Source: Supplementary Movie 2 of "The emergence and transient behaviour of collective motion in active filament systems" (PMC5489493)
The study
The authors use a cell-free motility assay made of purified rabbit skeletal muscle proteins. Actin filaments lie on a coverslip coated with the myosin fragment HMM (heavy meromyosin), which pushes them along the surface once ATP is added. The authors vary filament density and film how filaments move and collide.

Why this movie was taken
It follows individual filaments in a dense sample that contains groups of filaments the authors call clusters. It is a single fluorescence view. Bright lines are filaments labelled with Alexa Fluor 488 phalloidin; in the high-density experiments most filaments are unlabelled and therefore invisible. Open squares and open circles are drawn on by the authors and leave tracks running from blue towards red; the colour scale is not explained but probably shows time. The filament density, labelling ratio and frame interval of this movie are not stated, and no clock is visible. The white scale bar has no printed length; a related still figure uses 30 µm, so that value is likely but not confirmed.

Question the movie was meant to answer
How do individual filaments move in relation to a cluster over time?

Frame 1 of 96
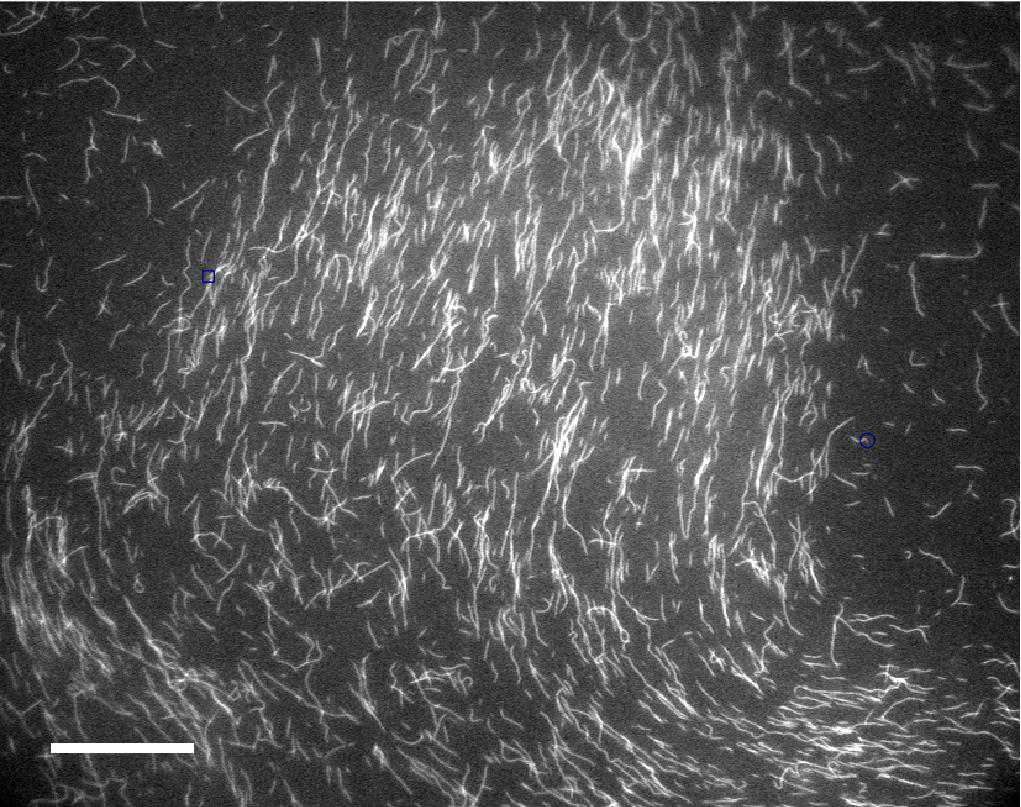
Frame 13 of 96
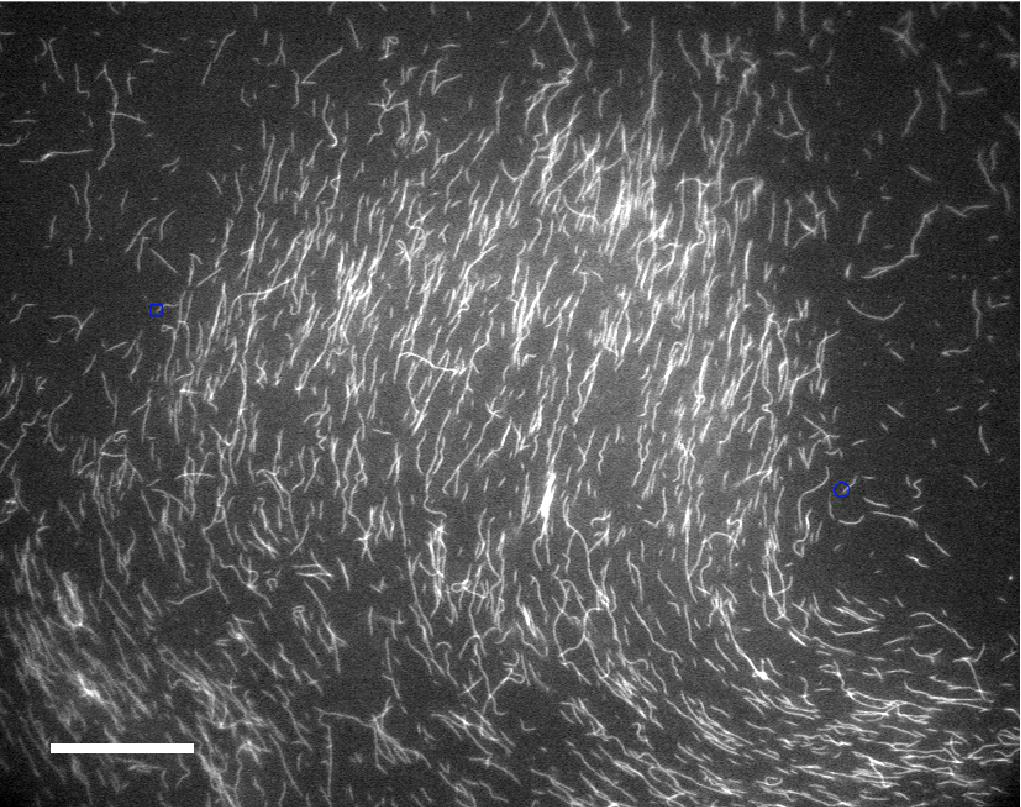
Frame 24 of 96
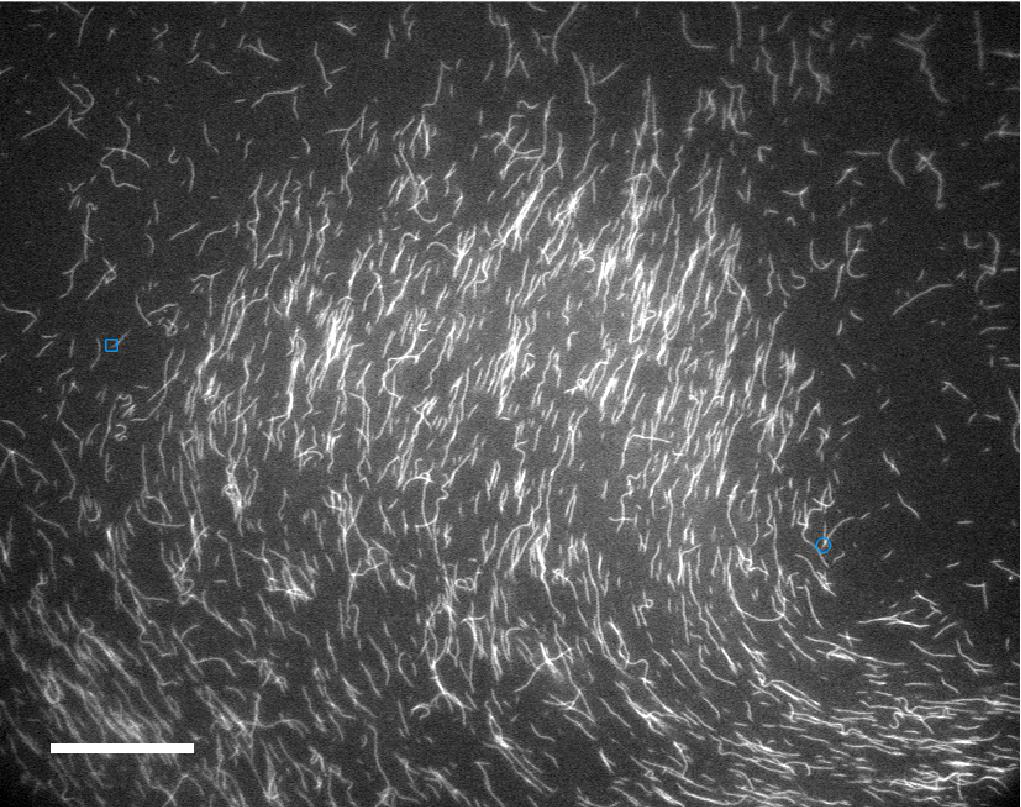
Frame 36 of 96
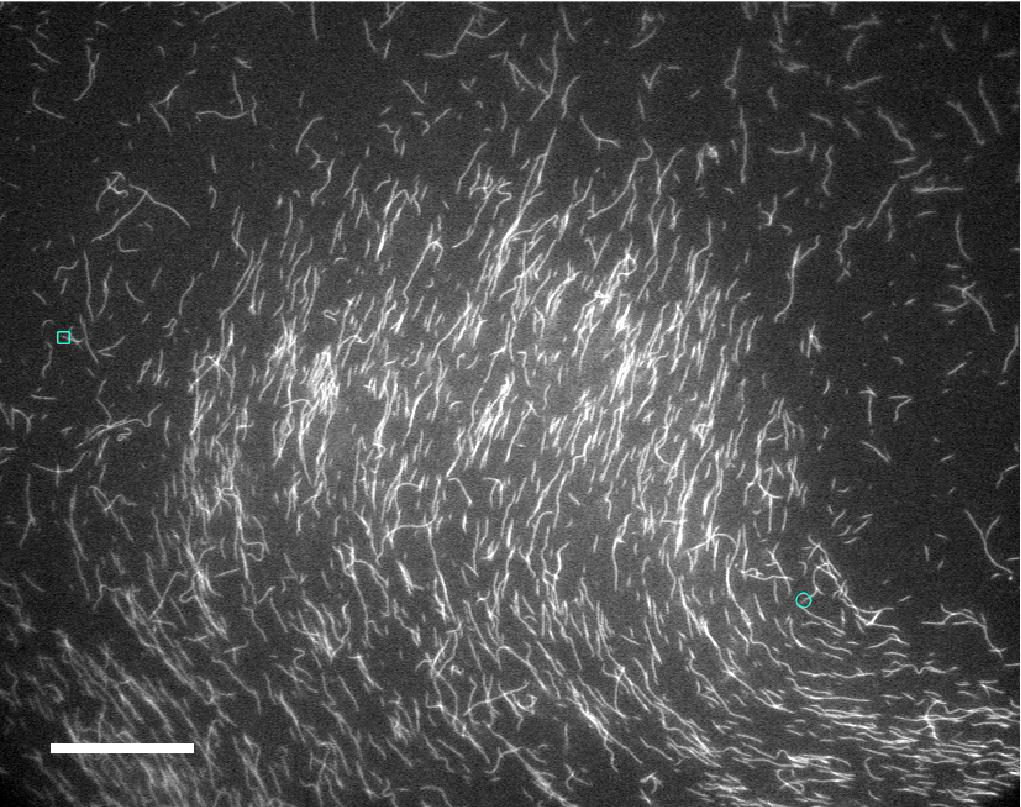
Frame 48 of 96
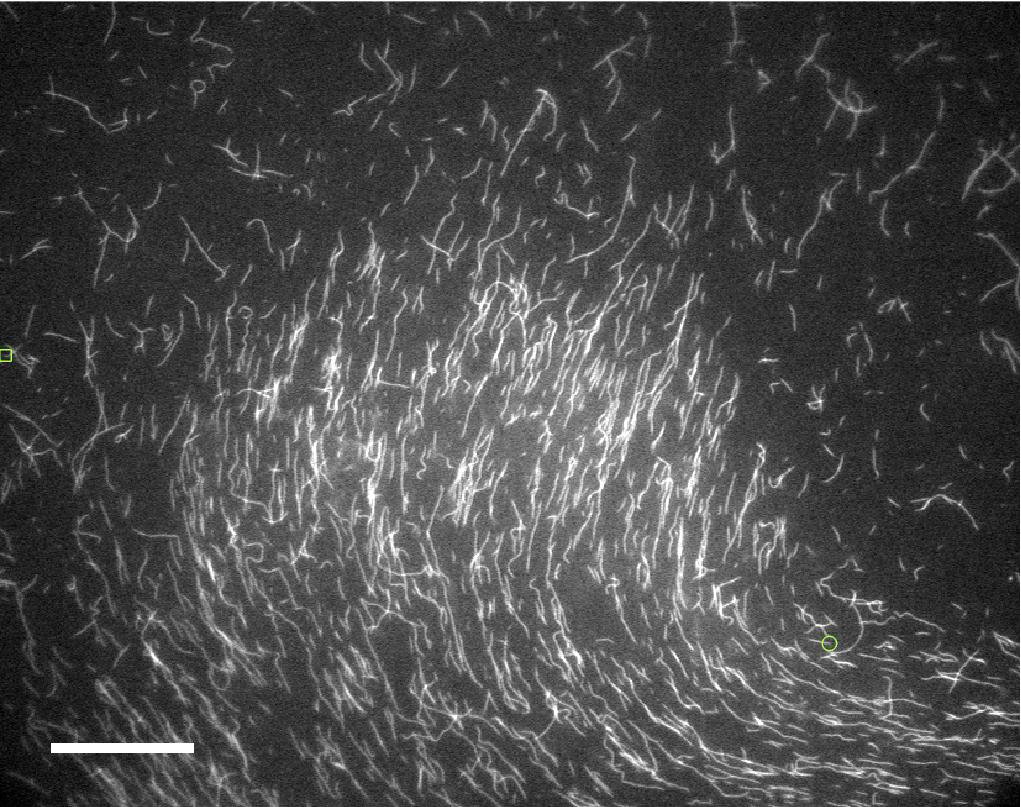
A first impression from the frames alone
The standing bend may be a confluence of two streams that outlasts one of its inputs. Seen: at frame 1 a separate dense stream, tilted differently from the cluster, fills the lower corner away from the bend, and the cluster's filaments curve where the two fields meet. By frames 72-86 that corner is much sparser and less ordered, yet the curve into the side stream persists. The notes discuss the bend without this second stream. Inference: oblique collisions with the second stream may have set the outgoing direction at first, and later filaments kept following it, so the path may be self-maintaining. A guiding surface and unlabelled filaments remain alternatives, and the second stream's polarity was not tracked.

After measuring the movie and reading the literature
Bent filament stream holds still; confluence not shown
In one film, a dense group of gliding actin filaments passes through a turn that stays almost fixed for about ten seconds, but a nearby second stream is never seen to reach the turn, and the film is too short to say whether that stream ever caused it.

What could not be tested comes first. The film has 86 live frames, about 10 s by Fig. 4a, whereas crossing the bend takes about 98-120 frames. The bend is never empty, the region below the field is unseen, and the surface was not re-filmed. Whether the bend outlasts a cause is therefore undecided.

The first reader saw a second stream in the lower-left corner and proposed that its collision with the cluster made the cluster turn, and that the turn survived the stream's decline. The stream, its decline and the lasting turn are real; the meeting is not seen.

The corner stream is well ordered early and tilted about 50 degrees from the cluster. In four of four time windows it moves down and to the right, well above shuffled controls. It does not oppose the outgoing stream, so that refutation fails. But a poorly ordered strip lies between it and the bend, and simulated tracers carried along the measured filament directions never reach the bend: 0 of 84 in each of six runs, all exits being through the bottom edge. The sharpest turning is beside nearly empty surface, farthest from the corner. A meeting below the field remains possible.

Nor does an input simply vanish. The ordered flow's left edge moves inward while the middle becomes ordered at nearly the same heading. The lower field is reorganised.

The robust result is a near-stationary turn in one movie. The place where the heading passes 60 degrees does not move within error in four of four columns; over all headings, ten of twelve fits agree, while two drift slowly downstream, by up to about 30 px. The same measurement recovers drifts imposed on the data. Meanwhile filament texture moves about 4.5 px per frame in all five sectors of the turn. Against strict stability, the outgoing heading rotates a few degrees and the left part of the cluster turns less by the end. The former correlates with corner decline, but both simply trend with time.

The simplest account is a long polar cluster on a curved path, each filament aligning with those ahead; this mechanism is inferred. Surface guidance would look similar. The source paper draws this turn as the motion of one cluster and shows clusters turning, without discussing the bend or corner stream in what I read. The other movie shows an earlier, disordered stage. A longer, wider recording, or fresh filaments on the same surface, would decide.

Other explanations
1. Oblique collision with the corner stream set the turn, which outlived it (first reader), about 7%. For: headings are compatible; outflow heading drifts as corner order falls. Against: 0 of 84 corner tracers reach the bend in each of 6 runs; poorly ordered gap between; the sharpest turning is on the side farthest from the corner. Untested below the field.
2. Corner stream and cluster are parts of one larger turning flow or neighbouring clusters, about 35%; this can be true together with the best explanation. For: the corner's left margin (x 0-60) turns from 113 to about 60 deg going down, the cluster's sense; the middle fills at that heading. Against: 5 of 5 corner streamlines turn slightly the other way at frames 1-14 (+9 to +33 deg).
3. Fixed surface guide or uneven HMM, about 15%. For: near-stationary turn. Against: dilute filaments nearby seem to wander without following it (maximum projections, by eye, not counted); chambers were sized to avoid boundary effects, which does not exclude local surface patterns.
4. Intrinsic one-handed curving, under 3%: rabbit skeletal myosin II gave 0.47 +- 8.8 deg/um.
5. Artefact (frozen frames, fixed pattern, bleaching, drift), under 3% for the bend: frozen tail excluded; shuffled, reversed and imposed-drift controls behave. Bleaching may affect ridge counts, not headings.

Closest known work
Nearest, opened: PMC5489493 (source). Same field; turn drawn in Fig. 4a, turning clusters in Figs 3f and 5b. Left as new: only the measurement, for one bend, that the turn is near-stationary while filaments pass through, and that a same-polarity corner stream does not reach it in view.
PMC7749307 (passages read): theory of interconverting polar waves and nematic lanes; polar clusters survive penetrating near-opposed ones. No standing bend that outlasts an input in the passages read.
PMC12867714 (passages read): dense actin gliding; near-straight single paths on skeletal myosin, stable rotating rings with a chiral myosin. Different motor and structure.
PMC11129142 (passages read): trenches guide actin swarms; engineered surface.
PMC8287809 (passages read): microtubule streams and merging bundles; different filament.
PMC6338466 (search listing only): simulated microtubule streaming.
Cited but not opened: Schaller 2010, Schaller & Bausch 2013, Huber 2018; they may show similar bends, so absence in print is not established.

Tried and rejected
Correlation without removing fixed pattern gave a false zero-motion peak. Removing the time average left many windows still peaking at zero lag, so direction was taken from forward-minus-backward asymmetry. The angle-weighted polarity estimate was noisy and was dropped for peak displacement. A broad corner box (x<250) showed almost no fall in ridge density (11.4% to 11.1%); the narrow box (x<140) showed loss of order. My earlier statement that the whole turn stays within about 20 px was too strong: one 75-deg fit drifts about 30 px, so the claim is now limited to the 60-deg position. Outflow-angle correlation was not read as causal. Crossings at x 700-820 are unreliable late, after the upper cluster has left. A corner streamline on emptied surface in frames 73-86 is meaningless.

